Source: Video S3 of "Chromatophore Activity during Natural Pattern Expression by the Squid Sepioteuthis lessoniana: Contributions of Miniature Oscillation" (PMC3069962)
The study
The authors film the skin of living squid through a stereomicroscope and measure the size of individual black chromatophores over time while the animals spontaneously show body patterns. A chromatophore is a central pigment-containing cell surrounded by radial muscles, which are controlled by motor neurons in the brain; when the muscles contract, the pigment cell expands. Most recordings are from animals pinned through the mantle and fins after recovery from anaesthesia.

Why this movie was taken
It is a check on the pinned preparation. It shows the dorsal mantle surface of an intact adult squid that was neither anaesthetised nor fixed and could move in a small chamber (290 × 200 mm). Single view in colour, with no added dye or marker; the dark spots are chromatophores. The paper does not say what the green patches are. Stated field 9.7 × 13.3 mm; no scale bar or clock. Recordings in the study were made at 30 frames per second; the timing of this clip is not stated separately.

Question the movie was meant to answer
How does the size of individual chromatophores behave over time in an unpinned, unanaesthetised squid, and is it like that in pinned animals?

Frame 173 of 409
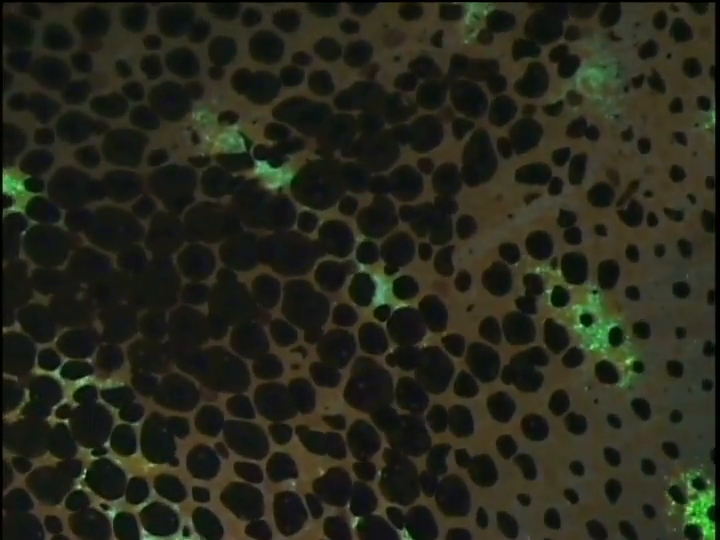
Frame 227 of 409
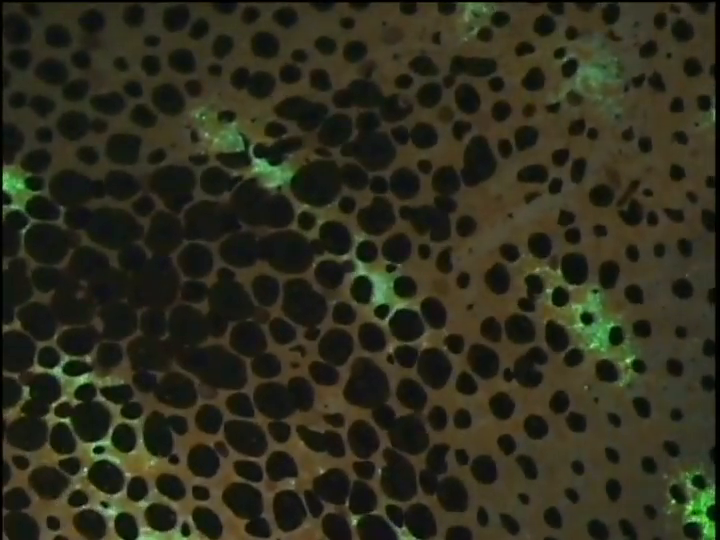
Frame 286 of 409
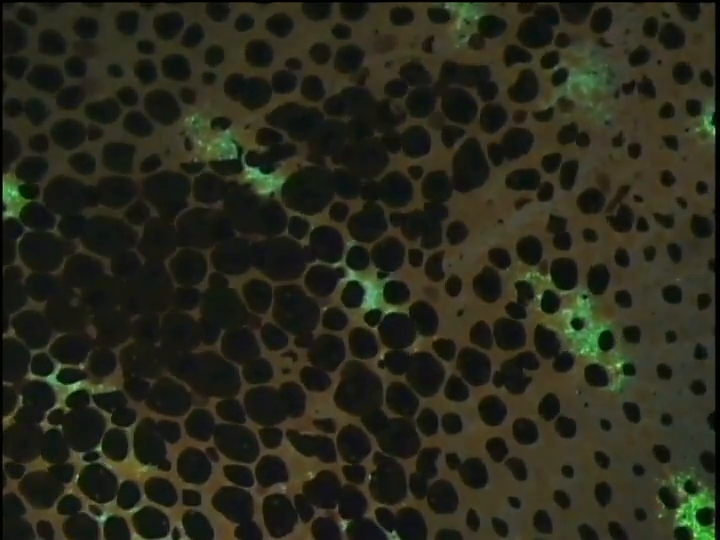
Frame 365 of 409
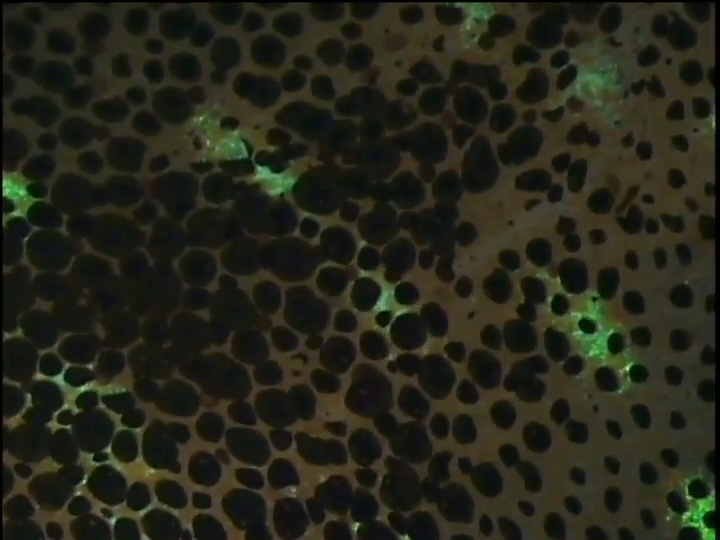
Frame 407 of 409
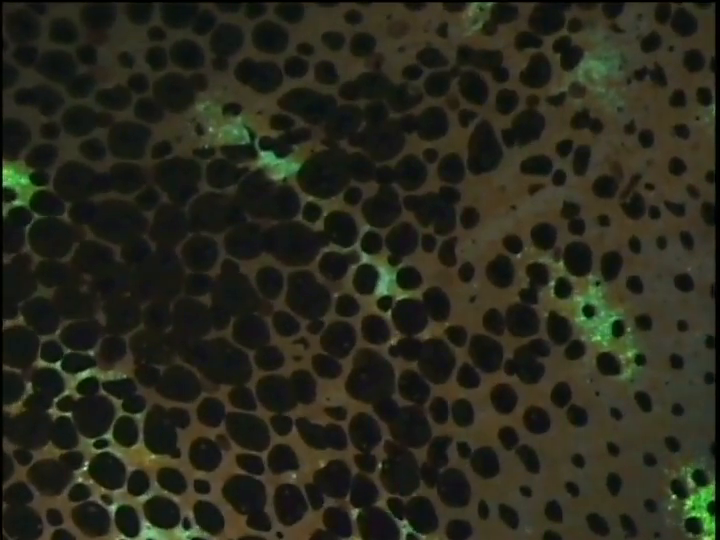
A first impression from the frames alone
Pale-side chromatophores step up to a higher holding level, then drop back, while boundary cells barely change. The frames show the outer dots widening at about frames 320-325 and staying wide between pulses until about frame 404. Boundary discs change little, so the gradient becomes less steep. The change looks like a switch between two holding levels more than a sum of pulses. Inference: a separate pool of motor neurons may be recruited, or firing may cross a threshold at which twitches fuse into tone. Small sacs lie at the sensitive end of the stretch curve, so equal extra drive to all cells could look the same.

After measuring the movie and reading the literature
Pale skin spots enlarge together and stay enlarged
In one unrestrained squid, 28 of 48 tracked pigment spots on the pale side of a skin pattern enlarged by more than a quarter within about half a second and stayed enlarged for roughly three seconds while most also twitched faster, a kind of change the authors had already plotted for one spot in a pinned squid.

Not testable here: what the motor neurons did. Came out against simple reading: twitches merely added together do not reproduce the smoothness of the held level.

What is seen. On the pale side of this free squid's mottle, 28 of 48 tracked chromatophores enlarged by more than a quarter after about frame 320; 20 did not. In 46 of 48 the size between twitches exceeded every earlier window sampled. The same test at five other times gave 0 to 12 of 48, the highest at a window spanning another rise. Cell spacing was unchanged and the outer-edge rise survived different thresholds and colours. Focus softened slightly.

Two parts need trimming. Dark-side and boundary cells did enlarge, by about 9% in median, and gained 36-47 px of area against 65 px in outer cells; they look flat because they start large. The 'drop back' rests on about three usable frames and does not reach the old level.

Switch or graded? A step fits better than a straight ramp, but onsets spread over about nine frames and the climb takes about thirteen. Earlier epochs sit at intermediate levels. Graded drive fits better than two levels.

More twitches or something added? Twitch rate rose in 22 of 28 responders and summed upstroke in 25 of 28, compared with frames 156-290. Yet rate also rose in 11 of 20 non-responders. Adding two earlier stretches of a cell's record gives about the right mean but too much ripple in 24 of 28 cells. Fused twitches, unsynchronised motor units or added tone could each explain that.

Separate pool? A response curve learned before the event from half the responders predicts the other half, 1.49 against 1.48 over 100 splits. Boundary cells rise slightly more than it predicts in 77% of cases. Nothing here requires a separate pool. Position still matters at matched size, in small samples (9 and 13 cells), so size alone is not enough.

In pinned squid, sudden expansion with a held level appears in both other movies, on the dark side. The source paper names this slow component 'basal expansion', plots it for one cell, and uses this movie only to show that oscillation persists without pins. What is left is a counted, many-cell example from one event in one unpinned animal. Interest is modest.

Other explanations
1) Separate or additional tonic input to the pale side, about 25%. For: ripple too small in 24 of 28; floor-step vs pulse size only rho 0.09-0.36 within outer cells, though floor split-half rho is 0.92. Against: the common-drive curve predicts held-out outer cells (1.49 vs 1.48); boundary cells rise too. 'Additional tone' remains open; 'separate pool' has no direct support.
2) Switch between two holding levels, about 5%. For: step beats ramp. Against: intermediate epochs; staggered onset.
3) Size-dependent response alone under equal drive, about 7%. For: predicted vs observed rho 0.83-0.91 in the 350-470 and <350 bands. Against: at matched size position matters (80-160 px: floor ratio 1.41 at x>640, n=9; 1.00 at 560-640, n=13); boundary cells exceed prediction in 77% of cases.
4) Focus, tilt, exposure or threshold, about 3%. For: edge gradient down about 9%, image slightly darker, which enlarged cells also cause. Against: spacing x1.006, threshold and colour checks, pulse-like traces.

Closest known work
Nearest: PMC3069962 (source, opened). Same: species, basal expansion with faster oscillation (Fig 1C). Differs: pinned, one plotted cell, no comparison of pale and dark cells through a change. Left as new: many cells measured through one such change in an unpinned squid, with the proportional rise largest on the pale side.
PMC13345625 (passages opened): several motor neurons per chromatophore; sustained current in one neuron partly expands five neighbours. Differs: other species; no held step across a pattern edge in passages read.
PMC5474490 (passages opened): cites Suzuki 2011 for low-level flicker; does not describe this in passages read.
PMC8250766 (passages opened): expansion of single chromatophores to a light flash in intact squid; startle, not a spontaneous held level.
PMC12303566 (word search only, no match): tracking method.
PMC10322717 (opening seen in search only): whole-pattern matching in cuttlefish.
Older nerve-stimulation studies of summation are known only through the source introduction.

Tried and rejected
- Single-split common-drive test gave 1.43 predicted vs 1.55 observed; over 100 splits the shortfall vanishes, so I no longer read it as underprediction in outer cells.
- Decay analysis: apparent floor 0.54, 0.74, 0.97 over three epochs; points towards added tone, but interrupted decays bias it and it was not calibrated.
- First-order deconvolution: median input 0.028, 0.070, 0.191; cannot separate asynchronous pulses from tone.
- Green-patch area as stretch control: 2388 to 2021 px; chromatophores cover it, so spacing used.
- Synchrony as cause: mean pairwise r 0.50 before, 0.46 during; no increase, which does not follow the paper's Fig 4 trend.
- Pulse-rate fit alone: weak (r 0.24 with floor) and underpredicts.
- First run on other movies gave no output; rerun.
- No labelled outlines for ground truth; crowded dark cells are under-sampled.

